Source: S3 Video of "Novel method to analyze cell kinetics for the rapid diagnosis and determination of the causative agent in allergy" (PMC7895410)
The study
The authors test an allergy assay (HiSAT) that films human granulocyte-rich blood cells in a gradient of a patient's serum, or of culture supernatant from lymphocytes incubated with an antigen, and measures the cells' velocity and distance travelled.

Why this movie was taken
It is one of five movies comparing a positive control (supernatant of PHA-stimulated lymphocytes) with sera of four patients, P3 to P6. This one uses serum from P4, a patient with pancytopenia who had allergy-like symptoms of unknown cause when blood was taken. The filmed cells come from a volunteer without allergy. They were loaded in the lower well of an EZ-TAXIScan chamber; serum was added to the upper well, making a gradient 250 µm long across an observation area 4 µm deep. Single panel, microscope view; no fluorescent marker is described. Images were recorded every 2 min in the experiments, but the time between the movie's 25 frames is not stated. No clock or scale bar is visible.

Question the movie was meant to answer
How do the granulocyte-rich cells behave over time when exposed to a gradient of this patient's serum?

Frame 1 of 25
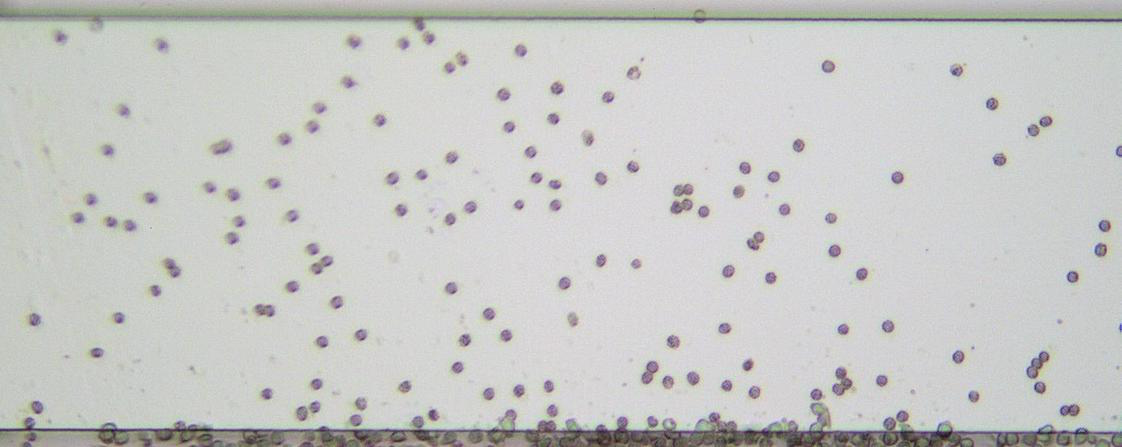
The system is a granulocyte-rich blood suspension from a non-allergic volunteer, probably mostly neutrophils with some eosinophils, carrying many small round cells that are most likely contaminating red cells. From other work, granulocytes sense chemokines, complement fragments such as C5a, or lipid mediators through G-protein-coupled receptors. Signalling then concentrates actin assembly at a leading edge and myosin contraction at the rear, so that the cell polarises and crawls up the gradient. The assay asks whether P4's serum contains enough of such signals, from whatever source, to make these cells move, and how fast and how far they go.

At this moment the granulocytes have hardly entered the shallow terrace. Over a hundred cells already lie scattered across it, but nearly all are round, uniform and about 7 to 8 µm wide against the 250 µm gradient, with no lamellipodium or uropod, which fits red cells better than granulocytes flattened in a 4 µm gap; without markers this is provisional. Only a few larger, paler cells show at the lower edge, by the well where the crowd was loaded. The scattered cells were probably carried in by flow during loading, so their position is not evidence of chemotaxis; displacement and shape change in later frames will be.

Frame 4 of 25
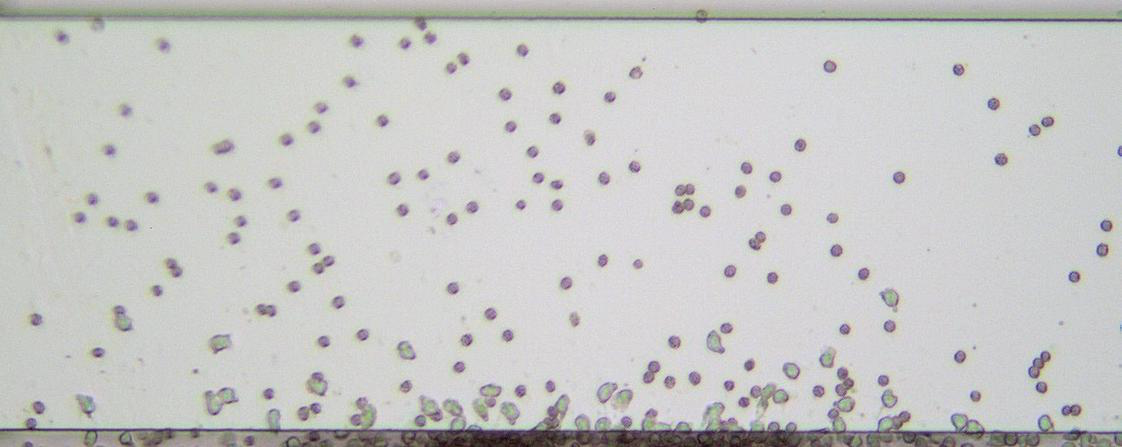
The granulocytes have begun to crawl. Larger, paler and irregular, they have emerged from the loading well in growing numbers, and the foremost has covered about a third of the terrace toward the serum. Some have a broad body with a narrow knob trailing toward the well, which fits an actin-driven front and a myosin-contracted uropod. The small round cells around them barely move, so bulk flow cannot explain this advance.

Those small cells neither spread nor crawl even as granulocytes pass among them, which supports reading them as red cells. The larger cells are most likely neutrophils or eosinophils, flattened in the 4 µm gap.

Chemoattractant in P4's serum could be guiding them, but cells leaving a crowded well by undirected, serum-stimulated motility would also spread this way at first. Persistence of individual paths should help distinguish the two.

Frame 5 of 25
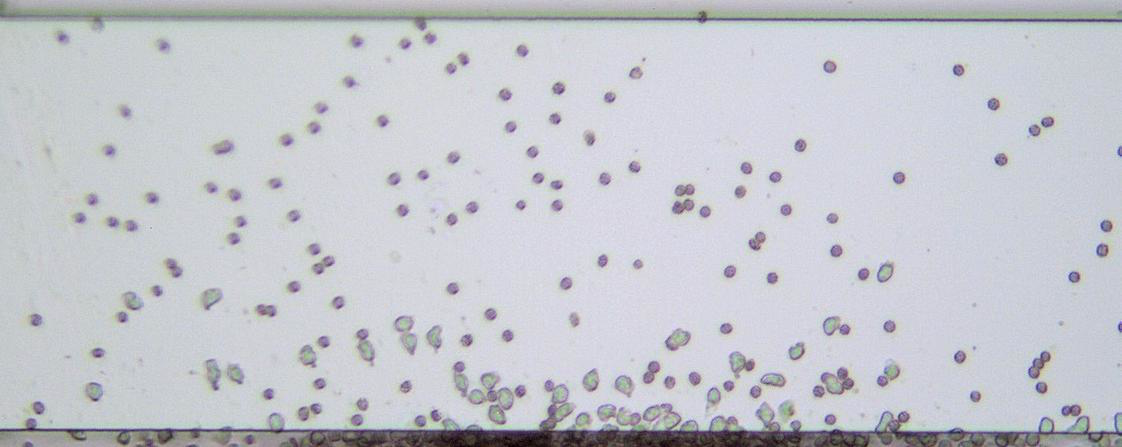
The granulocytes keep advancing as a broadening wave: the leaders crawl further toward the serum while a second, denser rank follows them out of the well. Taking the terrace as 250 µm long, the leading cells covered roughly 12 to 27 µm in this interval. At 2 min per frame that would be a typical neutrophil pace, but the interval is not confirmed. Most red cells stayed in place, even with granulocytes passing close by, so the advance is active crawling.

Several cells carry a narrow tail pointing back toward the well. This fits Rac-driven actin assembly at the front and RhoA–myosin contraction at the rear, as known from other work on neutrophils. Guidance is not perfect, though: one cell lies elongated across the gradient, and another appears to have moved mostly sideways until it met a red cell. The net bias toward serum favours chemotaxis, but dispersal from the crowded well still contributes a similar bias.

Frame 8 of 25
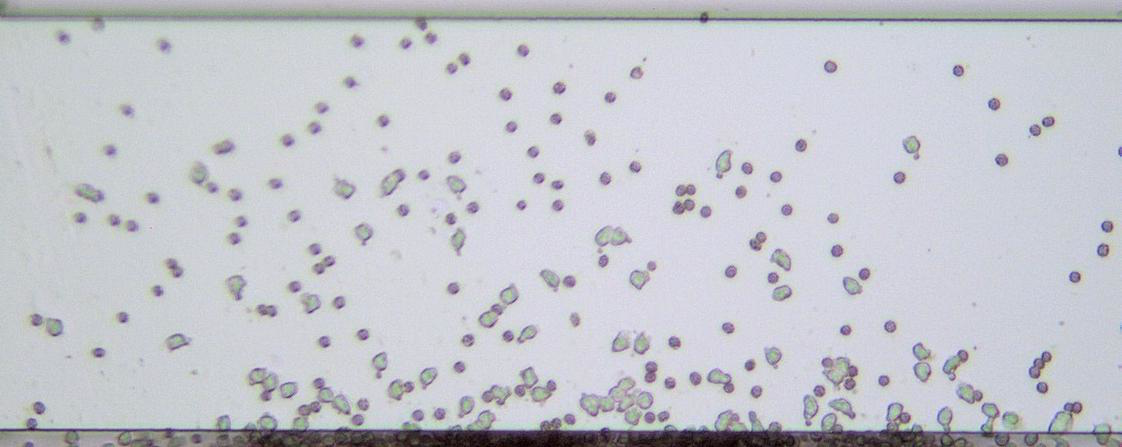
The granulocytes are now holding their course, which strengthens the case for chemotaxis over simple dispersal. In frame 5 none had passed mid-terrace; now about seven have, and none has reached the serum edge. The leader, well clear of the crowd, gained ground at every step, roughly 20 to 30 µm per frame on the 250 µm scale, wavering sideways but never turning back.

Many cells keep a knobbed uropod pointing toward the well. Probably G-protein-coupled receptors repeatedly re-aim actin assembly toward the serum while myosin retracts the rear. Leaders travel singly at first and followers keep emerging behind them; relayed signals such as LTB4 could help recruit these, but nothing here shows that.

Some granulocytes overlap red cells and pass on, leaving them in place or only nudged, so the force is the granulocytes' own. Which serum factor attracts them remains open: complement fragments or chemokines could do so without allergen involvement.

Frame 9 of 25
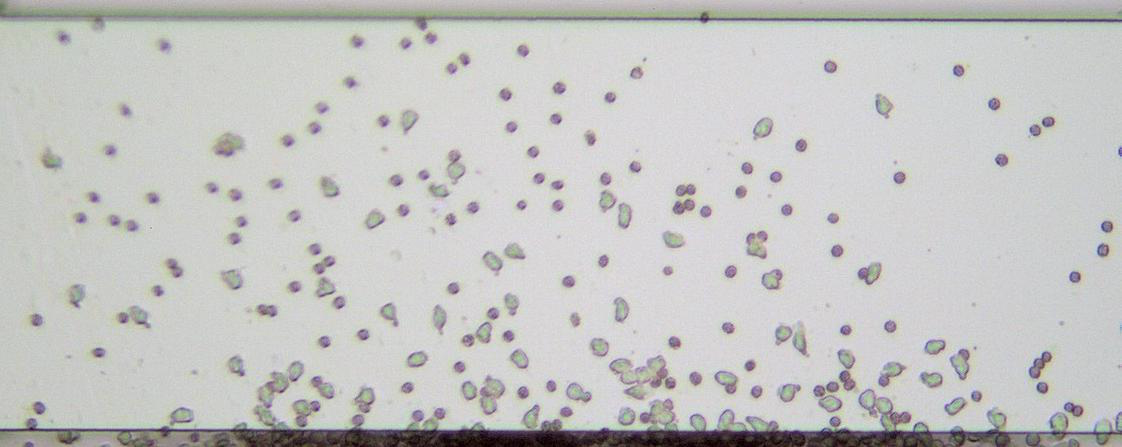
The granulocytes carry on up the gradient without the wave stalling: about eleven are now past mid-terrace, up from seven, and none has reached the serum edge. The leader gained another 25 µm or so toward the serum (taking the terrace as 250 µm) and has covered nearly four-fifths of it. So its receptors probably still read a usable gradient there, rather than being saturated or desensitised.

The response is uneven, though. Some cells appear to have gained over 30 µm, while two others at similar depth moved only about 10 µm or less, one mostly sideways. Pausing while the actin front re-forms, or a mix of granulocyte types, could explain this.

Two cells that were touching just past the crowd have separated and both advanced, so they were not firmly aggregated. A granulocyte left behind the red cell it had overlapped, and another probably nudged a small red cell a few micrometres, again pointing to active crawling.

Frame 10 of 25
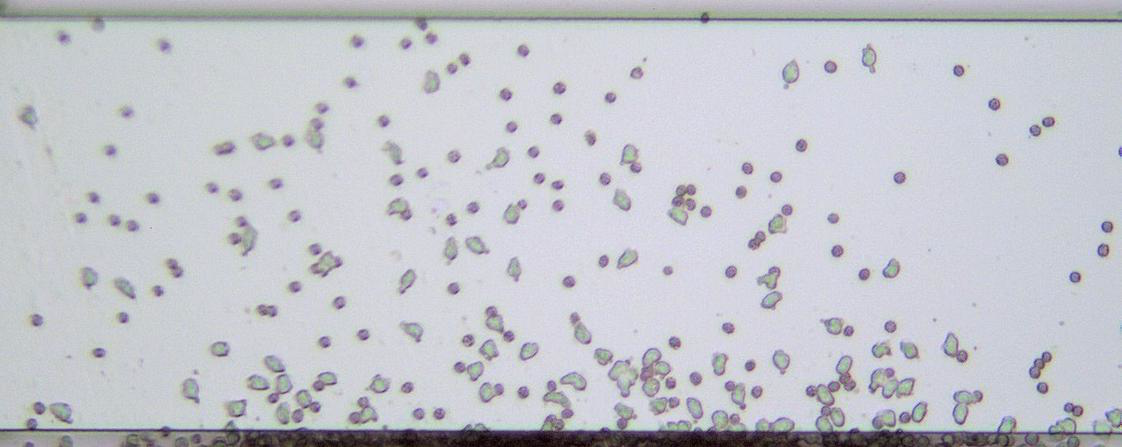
The granulocytes keep crawling up the gradient, and the two front-runners are nearing the serum edge without slowing. Taking the terrace as 250 µm, the leader gained about 30 µm and now lies roughly 22 µm from the edge. The second gained slightly more, on a slanting path. Probably about fourteen cells are now past mid-terrace, up from eleven, and none has visibly crossed. Several in the middle carry a knobbed uropod toward the well, so their front–rear axis stays largely aligned with the gradient.

Steering remains imperfect. A granulocyte that had overlapped a red cell on the upper terrace apparently slid off sideways, by about 20 µm, with almost no gain toward serum, while the red cell stayed behind. Another lower down also moved mainly sideways off its red cell. Competing actin protrusions could turn a cell this way; contact with the red cell is another possibility. The leaders' persistence favours chemotaxis, but does not identify the attractant or show an allergic cause.

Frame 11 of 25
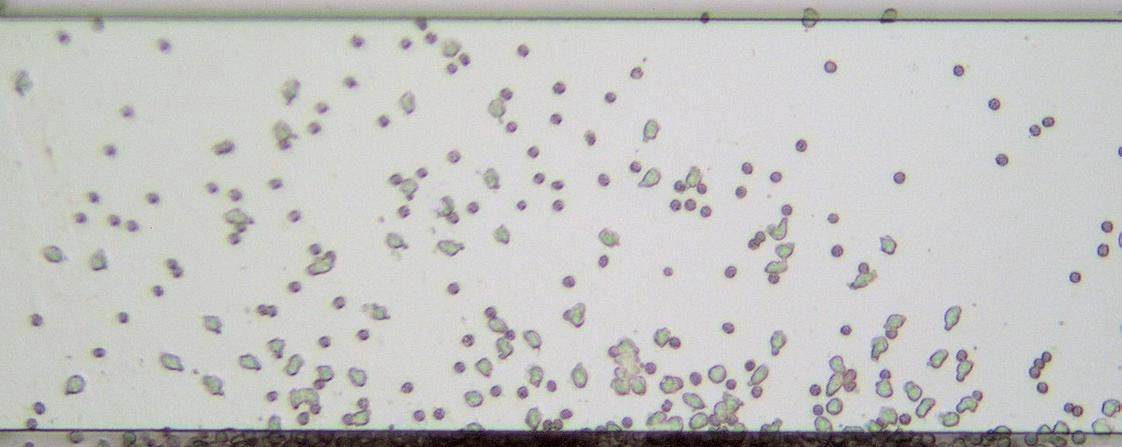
The chemotactic response has now spanned the whole gradient: the two front-running granulocytes have reached the serum edge and straddle it. Taking the terrace as 250 µm, each gained about 25 to 33 µm, so neither slowed measurably on the way. Both look more compact at the edge. They may be losing polarity where the gradient flattens, or just meeting the step in the chamber; their next move should help separate these.

Behind them, two others gained about 30 µm, while a granulocyte near mid-terrace barely advanced and two followers closed up below it. About fifteen are now past mid-terrace. One pushed through a small group of red cells, displacing one by about 7 µm, which shows the granulocyte generating local force.

Near the loading well, about seven granulocytes overlap in a clump whose middle already looks pale and poorly outlined, and it advances little as a group. Crowding or integrin adhesion could hold them; whether they separate will help tell.

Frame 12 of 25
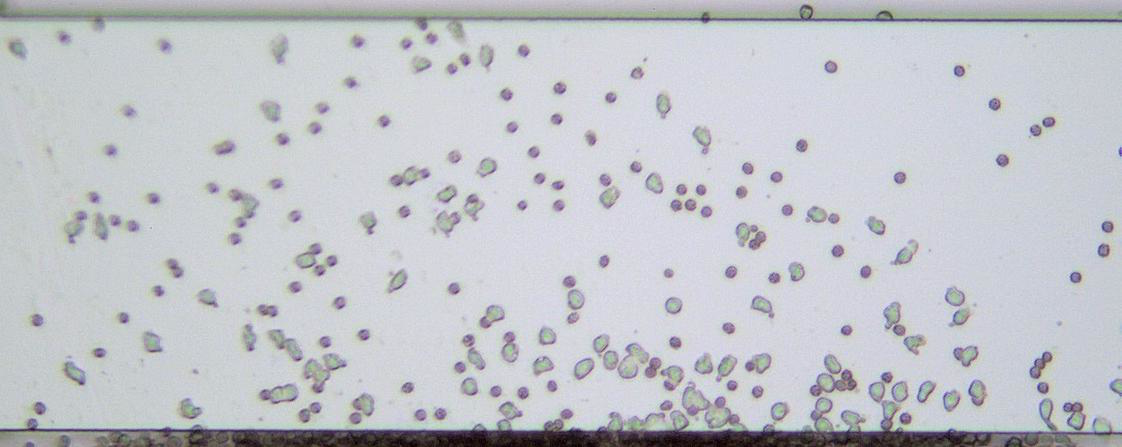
The granulocyte wave deepens while its two front-runners pause at the finish. Those that covered 25 to 33 µm last time have moved only a few micrometres (taking the terrace as 250 µm). One now lies just past the edge, and both look rounder and darker. Leaving the 4 µm gap would let a flattened cell round up, and a flattening gradient would remove the cue for a front. The frames cannot separate these, but neither cell has turned back.

Behind them the attraction still holds: about twenty granulocytes are past mid-terrace, up from fifteen, and several upper-terrace cells gained roughly 20 to 30 µm. One left its group of red cells behind. Steering is looser elsewhere: three granulocytes in near contact around mid-terrace appear to have dispersed largely sideways, and another barely moved.

The clump near the loading well has loosened into separately outlined cells, though two still overlap. That favours temporary crowding or weak, reversible adhesion over firm aggregation.

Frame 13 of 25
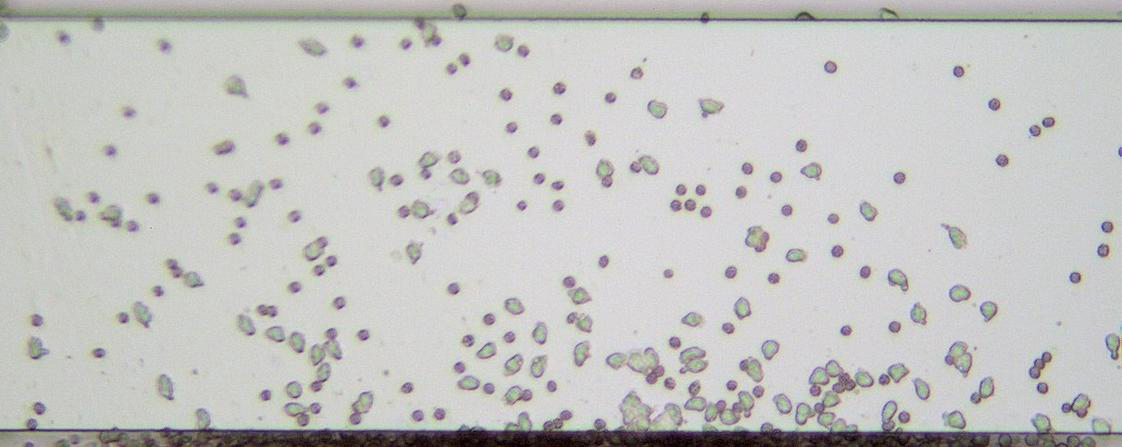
The granulocytes are still being drawn toward the serum, and a third has now reached the edge: one that lay just below it moved up about 12 µm (taking the terrace as 250 µm) and straddles it. Of two others close behind, one apparently gained about 20 µm and reached two red cells just below the edge, while the other gained only about 7 µm on a slant. The first two arrivals remain at the edge, so their advance has stopped there, from loss of gradient or the chamber step.

Heading is looser than in the early leaders. One granulocyte near the edge apparently travelled about 20 µm along it, perhaps because the cue is shallower there. On the more open side, another seems to have swung sideways and now trails its uropod toward the serum, as if a competing actin front had won. Behind them, several cells still gained 15 to 20 µm, but the number past mid-terrace is barely higher.

One granulocyte slid onto a trio of red cells; overlap alone does not show engulfment. Near the well a tight clump has formed again, so clumping recurs and the loosening at frame 12 was brief.

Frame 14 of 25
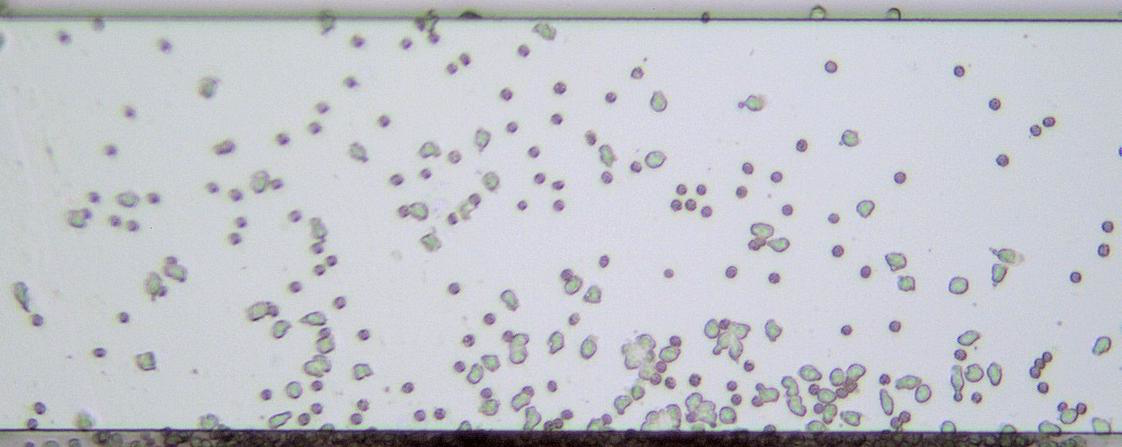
The granulocytes are now gathering with one another as well as climbing the gradient. Away from the loading-well crowd one clump has grown, and beside it about four cells have converged into a rosette, some with narrow tails pointing outward as if they had crawled inward. With open terrace around them, crowding at the well explains this less well. Known routes are Mac-1 adhesion and LTB4 signalling between neutrophils, but neither is shown here, and the clumps may not last.

At the front, two more granulocytes have reached the serum edge, one gaining about 15 µm (taking the terrace as 250 µm) and one about 7 µm past two red cells, making five. The first two arrivals slid about 6 to 7 µm along the edge without turning back. Below them the pace has dropped: typical steps on the serum-side half are now about 8 µm, against roughly 14 to 28 µm in frames 7 to 12. Two granulocytes near the top moved roughly 25 µm mainly sideways, and the cell that had reversed polarity apparently went sideways and slightly back toward the well, so it was truly misdirected. The granulocyte that overlapped red cells has moved off them, leaving them behind, which argues against engulfment.

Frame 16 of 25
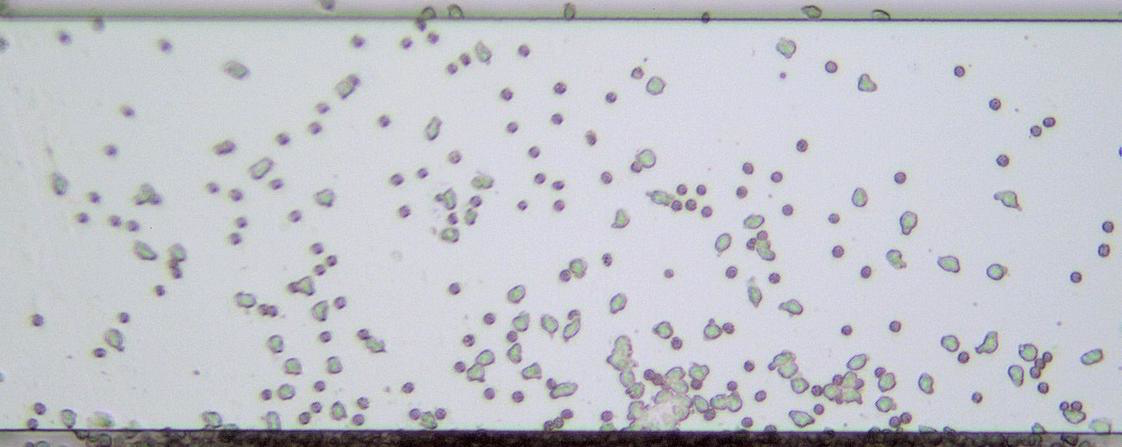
The granulocytes' contacts are turning out to be partly reversible. The rosette had broken up within one frame, and its neighbourhood now holds mostly separate, polarised cells, several closer to the serum. The neighbouring clump has stretched and thinned, and a chain of cells links it to a larger cluster by the well, which has grown around a pale, poorly outlined centre. Overlapping or strongly spread cells could give that look; cell damage is possible but not shown. So far contacts have broken sooner in open terrace than where cells are crowded.

Climbing continues at a reduced pace, with typical steps of about 10 µm on the serum-side half (taking the terrace as 250 µm). About six granulocytes now lie at or beyond the serum edge, and one upper-terrace cell still gained roughly 50 µm over two frames, so the slowing is not shared by every cell. Another first moved diagonally, then turned toward the serum, so steering errors can be corrected. It dragged a small round body at its rear, then left it behind; this could be a platelet or shed uropod fragment.

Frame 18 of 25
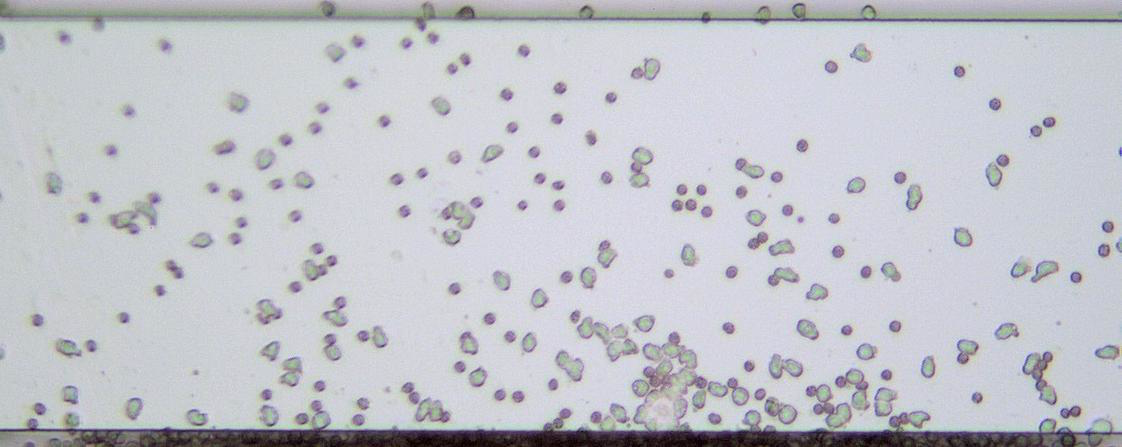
The granulocytes now divide between climbing and local gathering. The chain by the large cluster first came apart into separate cells, then about five regrouped beside it, while more granulocytes lined its serum-facing side. Its pale centre stayed put. This resembles neutrophil swarming, in which LTB4 relayed between neutrophils recruits and aggregates others elsewhere (PMC9038224), but no signal is reported here. Just past mid-terrace a small group also presses together around two red cells, though one member left toward the serum, so contacts can hold in open terrace too.

Climbing continues slowly: two more granulocytes reached the serum edge, making about eight, yet about twenty remain between mid-terrace and the edge, as in frame 13, so this half is filling barely faster than it empties. Earlier arrivals slid roughly 7 to 11 µm along the edge (taking the terrace as 250 µm) without turning back, so they remain motile but probably lack a directional cue. Below them, one cell zigzagged over a red cell yet gained about 19 µm, while another stalled beside a red cell, again showing uneven responses.

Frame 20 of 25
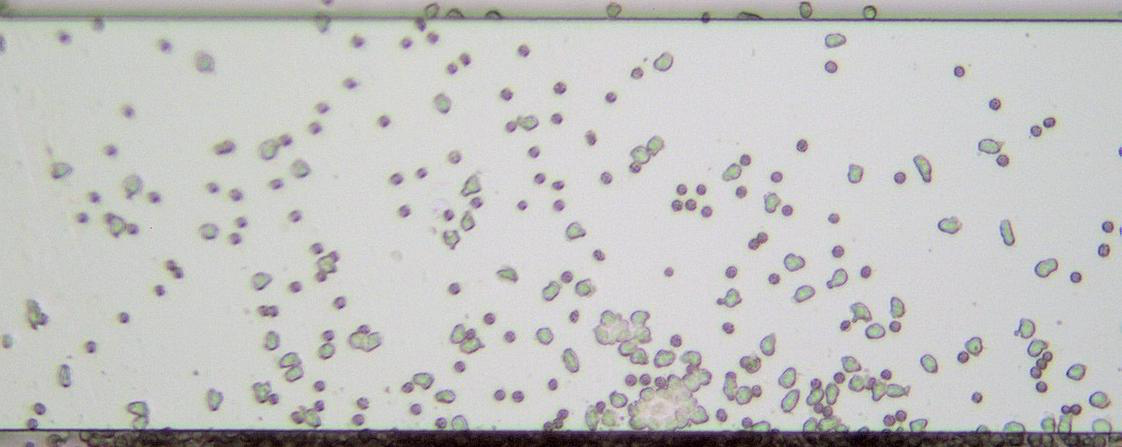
The granulocytes near the well are packing into clusters, while gatherings farther out come apart. The regrouped cells beside the large cluster have pulled together, losing their separate outlines around a pale centre. The large cluster also broadened to between 40 and 50 µm (taking the terrace as 250 µm), with overlapping granulocytes at its rim and a few red cells beside it. A second pale core makes a local defect less likely and fits tight adhesion and spreading, perhaps reinforced by LTB4; cell death is possible but unproven.

By contrast, the group around two red cells just past mid-terrace has loosened into about three cells, with one heading toward the serum.

Climbing continues: one more granulocyte reached the serum edge, and another gained about 24 µm on a slant. A compact cell with a dark, mottled interior, unlike its paler neighbours, has climbed about 27 µm from beside the well in two frames; it could be a granulocyte holding engulfed material or a different cell type. An isolated cell apparently crawled sideways and back toward the well, so the serum cue does not steer every cell.

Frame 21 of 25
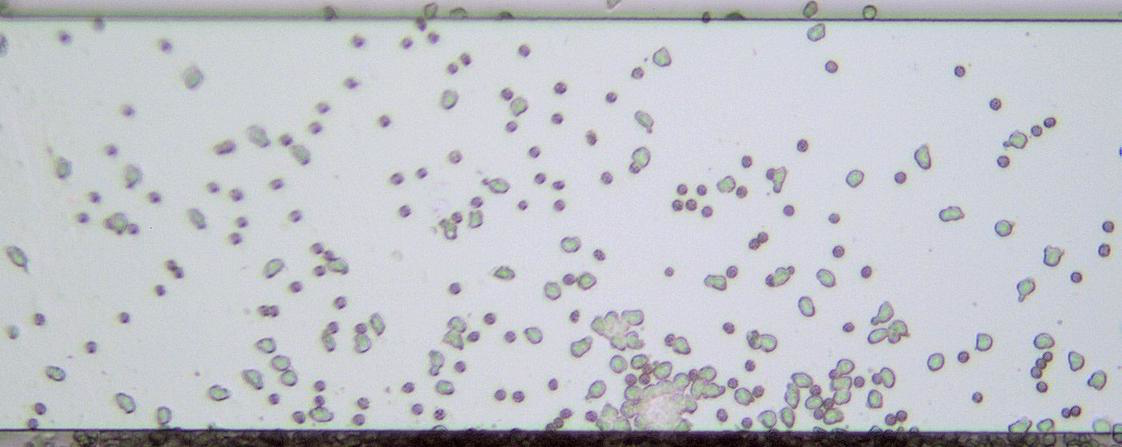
The granulocytes are clustering further near the loading well, while climbing on the upper terrace stays slow. The large cluster has gained closely packed cells along its side nearest another gathering, where about eight to ten granulocytes now crowd around a few red cells. Above that, three that were separate have come into contact. The smaller pale-cored cluster has not grown; its rim has become lobed and cells below it are now separate. Local attractants such as LTB4 or simple adhesive collisions could drive this.

Several upper-terrace granulocytes gained only 10 µm or less (taking the terrace as 250 µm), and one pale cell slipped about 8 µm back toward the well. Another moved some 13 µm mostly along the edge. A few stay pressed against the same red cells as in the last frame, so contact may hold some of them. The cue may also be shallower there, or receptors desensitised. Climbing has not stopped, as a few lower cells still gained roughly 15 to 25 µm, and the dark, mottled cell another 15 µm straight toward the serum.

No new cell clearly reached the edge, but two earlier arrivals moved further onto the serum side.

